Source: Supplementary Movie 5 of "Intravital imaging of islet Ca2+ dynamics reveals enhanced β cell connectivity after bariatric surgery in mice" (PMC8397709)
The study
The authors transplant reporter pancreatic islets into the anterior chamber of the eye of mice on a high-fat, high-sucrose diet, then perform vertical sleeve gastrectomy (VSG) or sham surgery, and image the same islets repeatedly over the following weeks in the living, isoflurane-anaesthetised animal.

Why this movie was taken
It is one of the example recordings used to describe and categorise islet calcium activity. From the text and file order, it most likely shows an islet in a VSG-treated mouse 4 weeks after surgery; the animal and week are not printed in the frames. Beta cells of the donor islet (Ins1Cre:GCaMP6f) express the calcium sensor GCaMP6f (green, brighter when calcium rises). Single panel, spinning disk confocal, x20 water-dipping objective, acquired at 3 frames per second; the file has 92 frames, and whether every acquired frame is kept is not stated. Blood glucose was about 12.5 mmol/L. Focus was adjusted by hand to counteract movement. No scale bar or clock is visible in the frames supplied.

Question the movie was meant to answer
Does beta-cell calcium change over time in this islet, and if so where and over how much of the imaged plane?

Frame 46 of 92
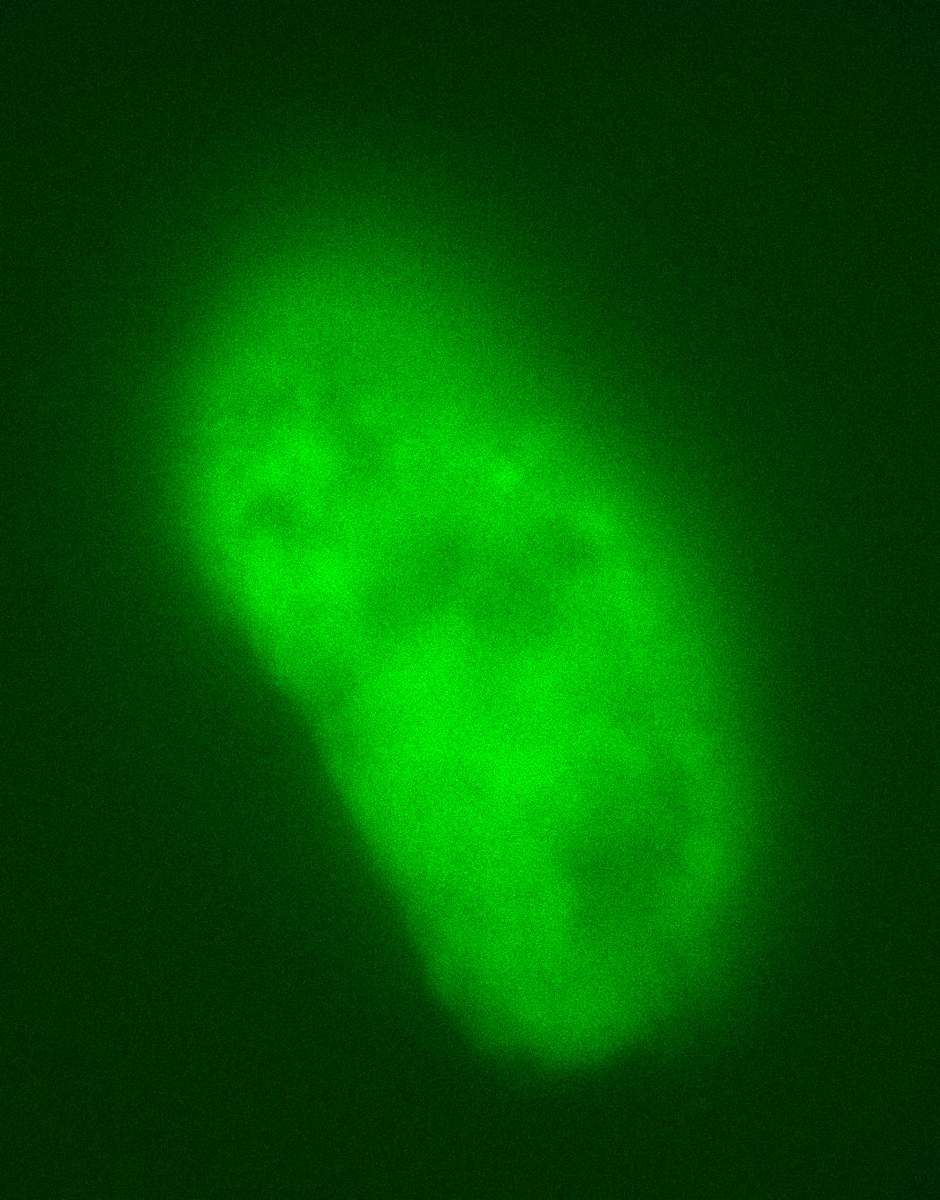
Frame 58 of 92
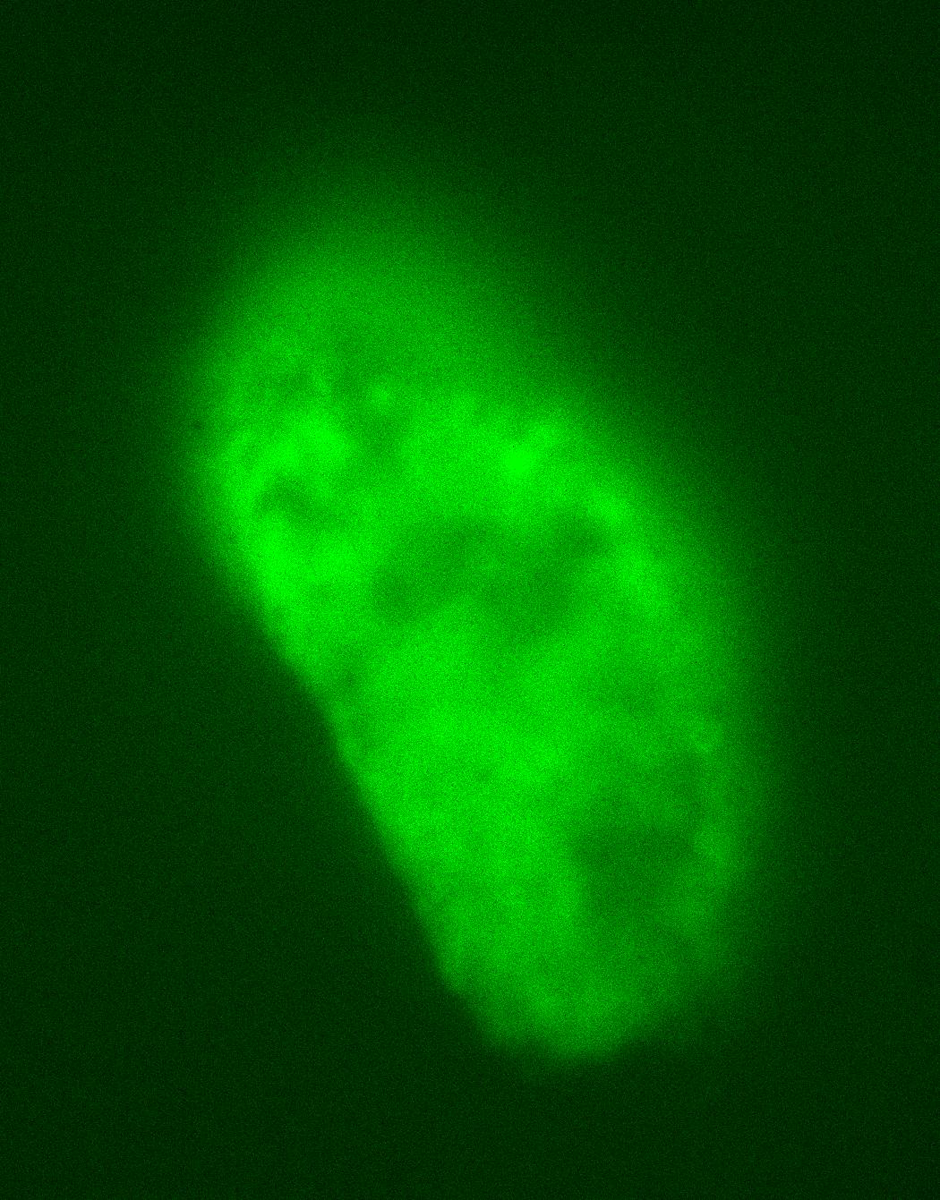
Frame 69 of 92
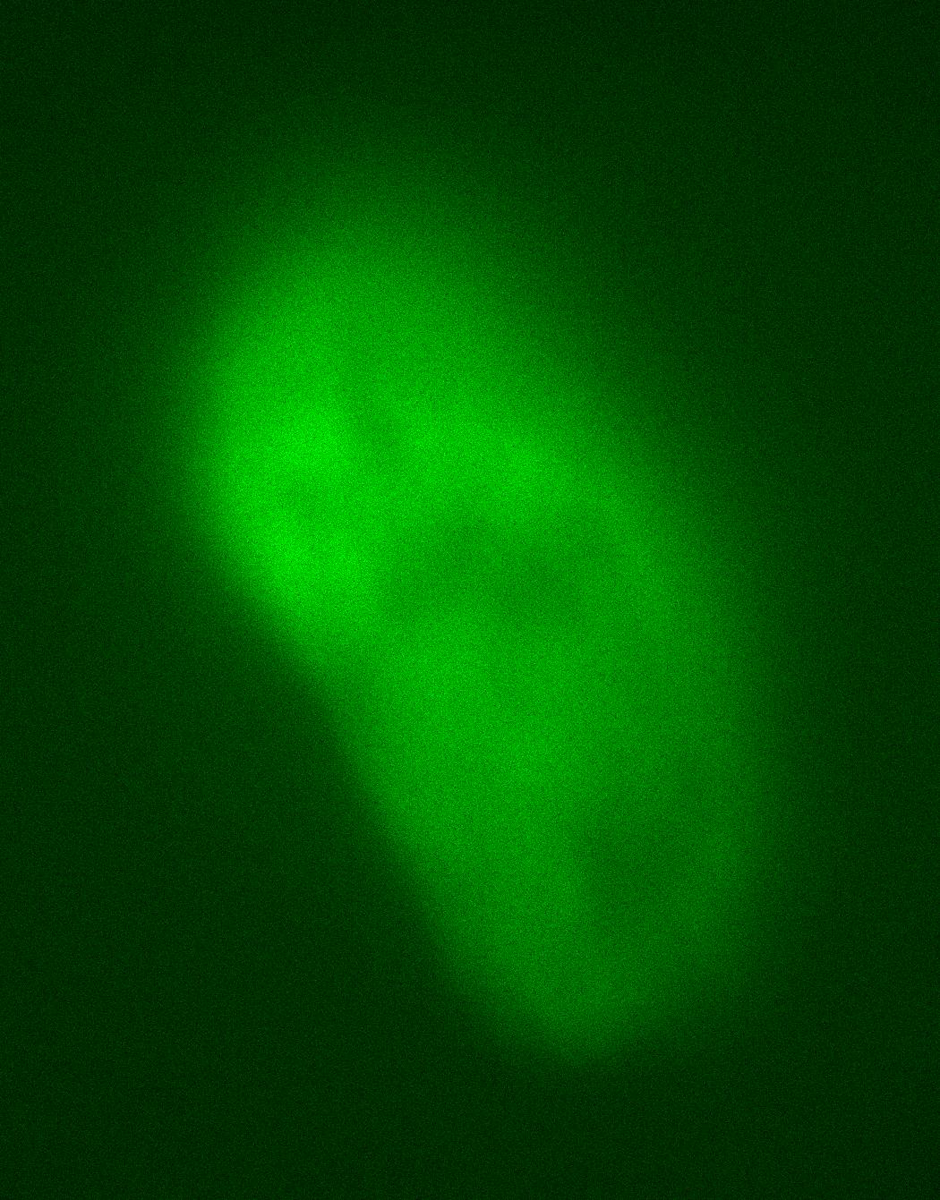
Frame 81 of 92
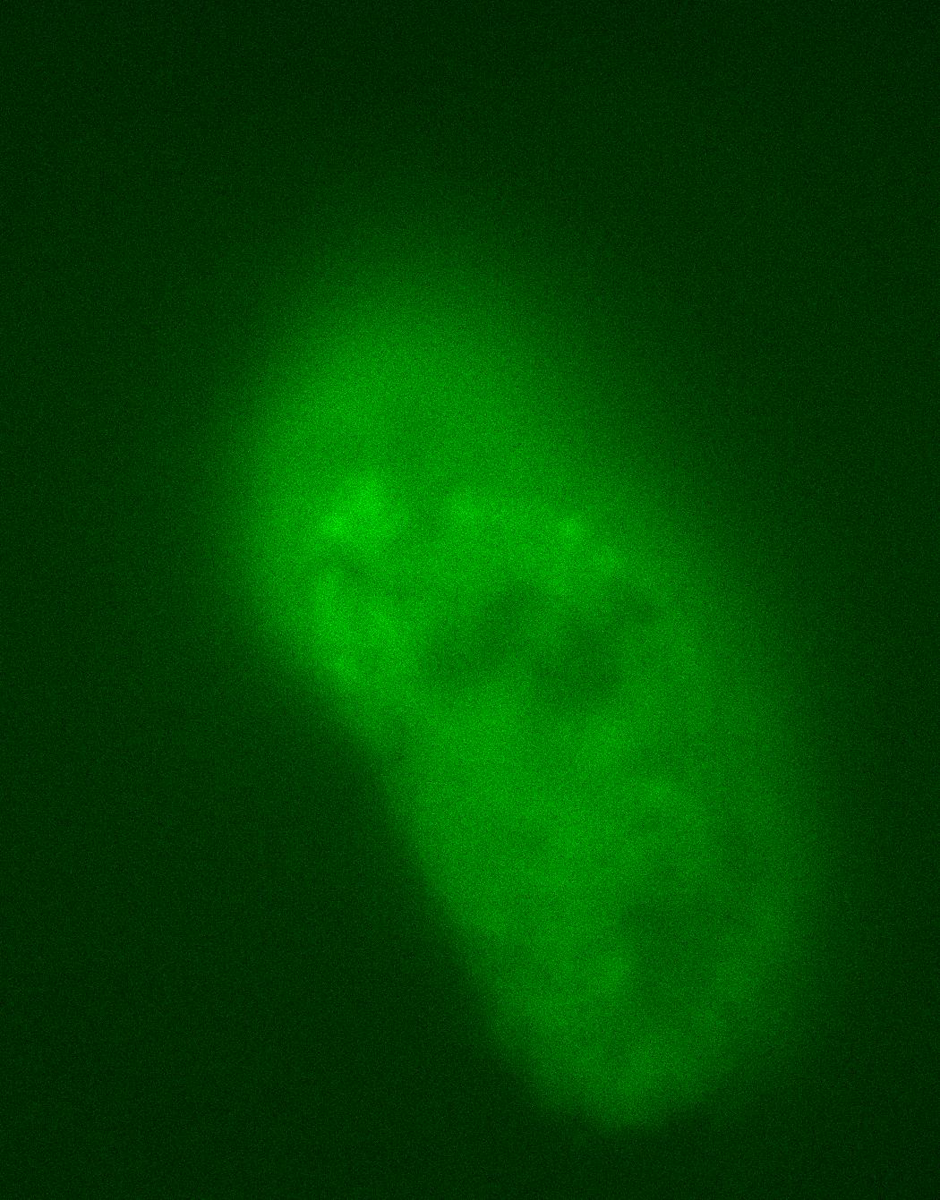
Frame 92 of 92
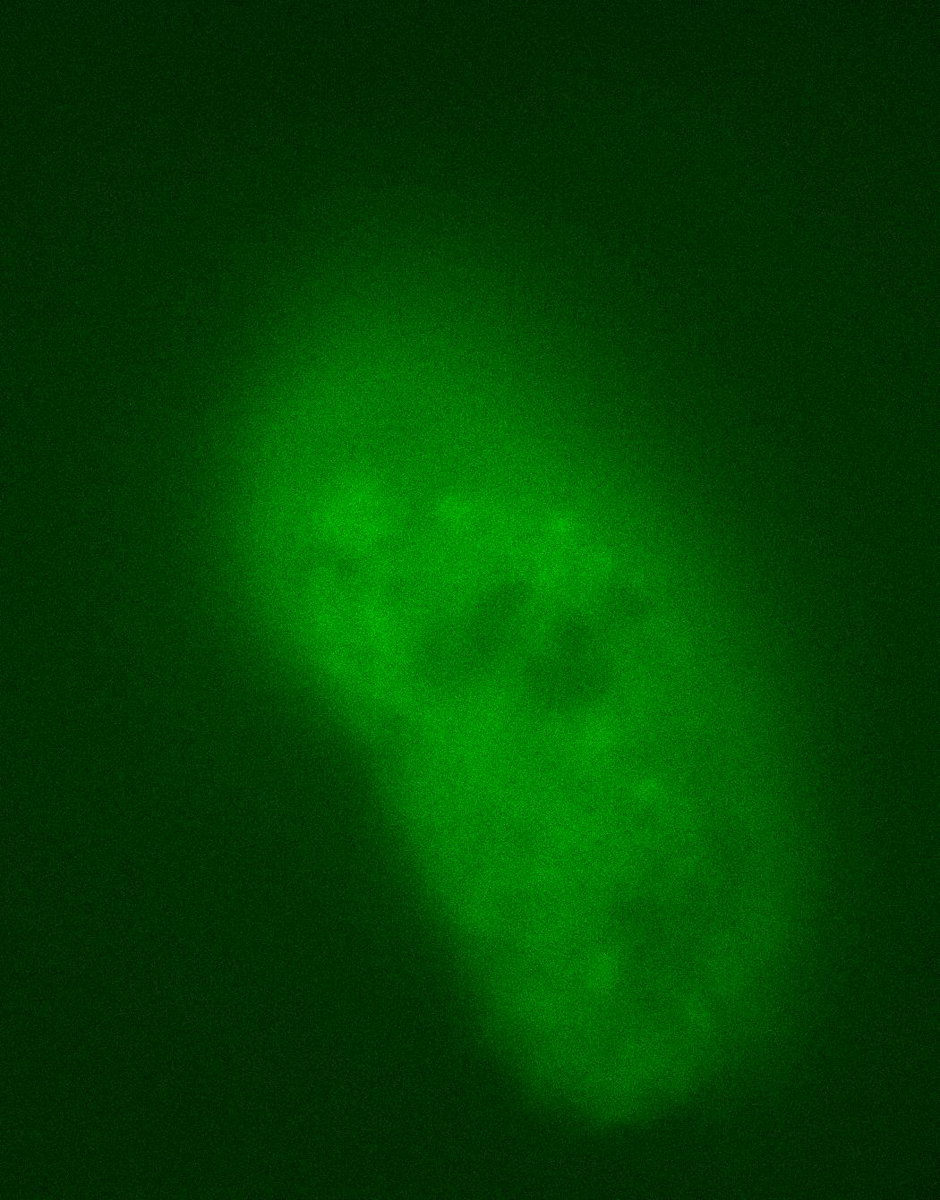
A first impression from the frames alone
Calcium switches off as an ordered front along the islet, taking several seconds to cross it. Seen: the tip and shoulder-side rim of the tapering half dim first (58-63), the rest of the tapering half follows (63-68), and the shoulder then declines. The blunt end and flank stay bright until about frame 76 and fall by 79-84. Established: coupled islets carry calcium waves, and most attention goes to the activation wave. Inference: the sequence lasts about 6 s if no frames were dropped, which is slow for a simple electrical wave. Repolarisation may move in steps, each region holding out until its own potassium conductance overcomes depolarising current from its neighbours. A timing gradient of independent cells (a phase wave) would look the same. One episode at one depth cannot separate these.

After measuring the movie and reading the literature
Islet calcium switches off from end to end
In one recorded event in one transplanted islet in a living mouse's eye, the calcium signal turned off in order from one end to the other over about five seconds, a kind of turn-off wave already known from pancreas slices; two of the four other movies from the study with an event show a similar clear order.

The tests that would show a cause could not be run: no voltage, coupling block or calcium-insensitive reference was recorded, and Movie 5 holds a single off-event. What follows is therefore about order, not mechanism.

The order is there. After registration, half-fall times run without a break from the tip (frame 61.4) to the blunt end (77.3), 8 of 8 bands, 5.3 s at the stated 3 frames per second. A block map shows the same gradient, almost wholly along the long axis. One measure disagrees: the time at which each band has lost its first fifth is not ordered, and the blunt end begins to dim about as early as the tip. The main fall is a sweep; its beginning is not.

The refocus between frames 69 and 70 does not make the sweep. Before it, the tip is already at 0.59 of its recent plateau and the blunt end at 0.95; afterwards the blunt end makes its fall while the tip hardly changes. Tip contrast holds as its brightness drops. Blunt-end contrast does change at the step, so late times there may be off by a few frames. A breathing-like blur every 4-5 frames supports real-time playback.

Among five other movies, four have an event. Two, Movies 1 and 6, switch off in clear order, over about 18 and 14 frames. Movie 4 is weak and Movie 2 falls together. In Movies 1 and 6 the off takes longer than the on; in Movies 2 and 4 it does not. A slower off is therefore not general. Movie 1 was measured without registration.

A front handed from neighbour to neighbour and a gradient in when each region ends its own burst both fit. The proposed stepwise potassium conductance is untested.

The source paper, in the passages read, describes how waves start and spread, not how they end. Its Fig 2bii, apparently the same islet in another episode, plots a staggered decline in the opposite order by eye, though a focus jump disturbs that trace. Figs 1, 3, 4 and 5 were not opened.

The phenomenon is known. Dolensek and colleagues mapped wave-like calcium decrease and repolarisation in slices, with directions that can part from the onset; light-sheet work shows the wave axis rotating. What remains new is the living-animal setting and a slow oscillation. Whether the off axis varies from cycle to cycle needs the full three-minute recordings.

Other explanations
1. Phase gradient: regions end their own bursts at different times with little propagation. For: off direction differs from on in Movie 6. Nothing decisive against. About 35%.

2. Focus, tilt or drift. For: refocus at 69-70, lower blunt-end contrast afterwards, unordered 80% times. Against: pre-step frames alone show 0.95 to 0.59 blunt to tip; tip contrast unchanged while tip brightness falls by about 40%; Movie 6 shows an ordered fall with shifts under 7 half-resolution pixels. About 5% as sole cause; may shift blunt-end times by a few frames.

3. Photobleaching. Against: long plateau, then a regional 45-53% fall within seconds; Movie 6 recovers. About 1%.

4. Dropped or spliced frames. Against: the blur rhythm and fairly continuous decline. About 10% for some timing error; it would not create the order.

5. Out-of-plane light. Likely present; expected to blur a gradient rather than create one (inference).

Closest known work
Nearest: PMC3855743 (Dolensek 2013; passages read), mouse pancreas slices, 12 mM glucose. Half-amplitude start and end times were mapped. Calcium decrease spreads wave-like, repolarisation also, and end and start directions differ by more than 90 degrees in 2 of 6 islets for calcium. Same: an ordered off-front whose direction can differ from the on-front. Different: slices, 2-3 s oscillations, median calcium wave speed 89 um/s. What is left as new is only the setting: an eye graft in a living mouse, on a slow oscillation.

PMC11820133 (passages read), light-sheet of whole isolated islets: early-phase cells depolarise and repolarise first; the wave axis changes substantially in 57% of 25 islets. Different: ex vivo; on and off mostly combined in one phase measure.

PMC3554663 (passages read): calcium waves about 80 um/s; deactivation after glucose is lowered, median delay 18 s from the first cell, no clear spatial pattern. A different event.

PMC11996457 (only the abstract available): eye-graft islets in vivo, incomplete and abortive waves in hyperglycaemia; no off-order in what I read.

PMC8289414 and PMC10607672: search listings only, not opened.

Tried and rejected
Focus or tilt as sole cause: tested with pre-step and post-step frames and normalised contrast; rejected. Slower off than on as a general rule: rejected, 2 of 4 movies go the other way. Registration of Movies 1 and 3 failed (shifts above 100 pixels) and those traces were discarded; Movie 1 was re-measured unregistered and Movie 3 judged by eye. Fig 2bii as the same segment as Movie 5: rejected, because its trace begins at baseline. The first registration script failed on a library argument.

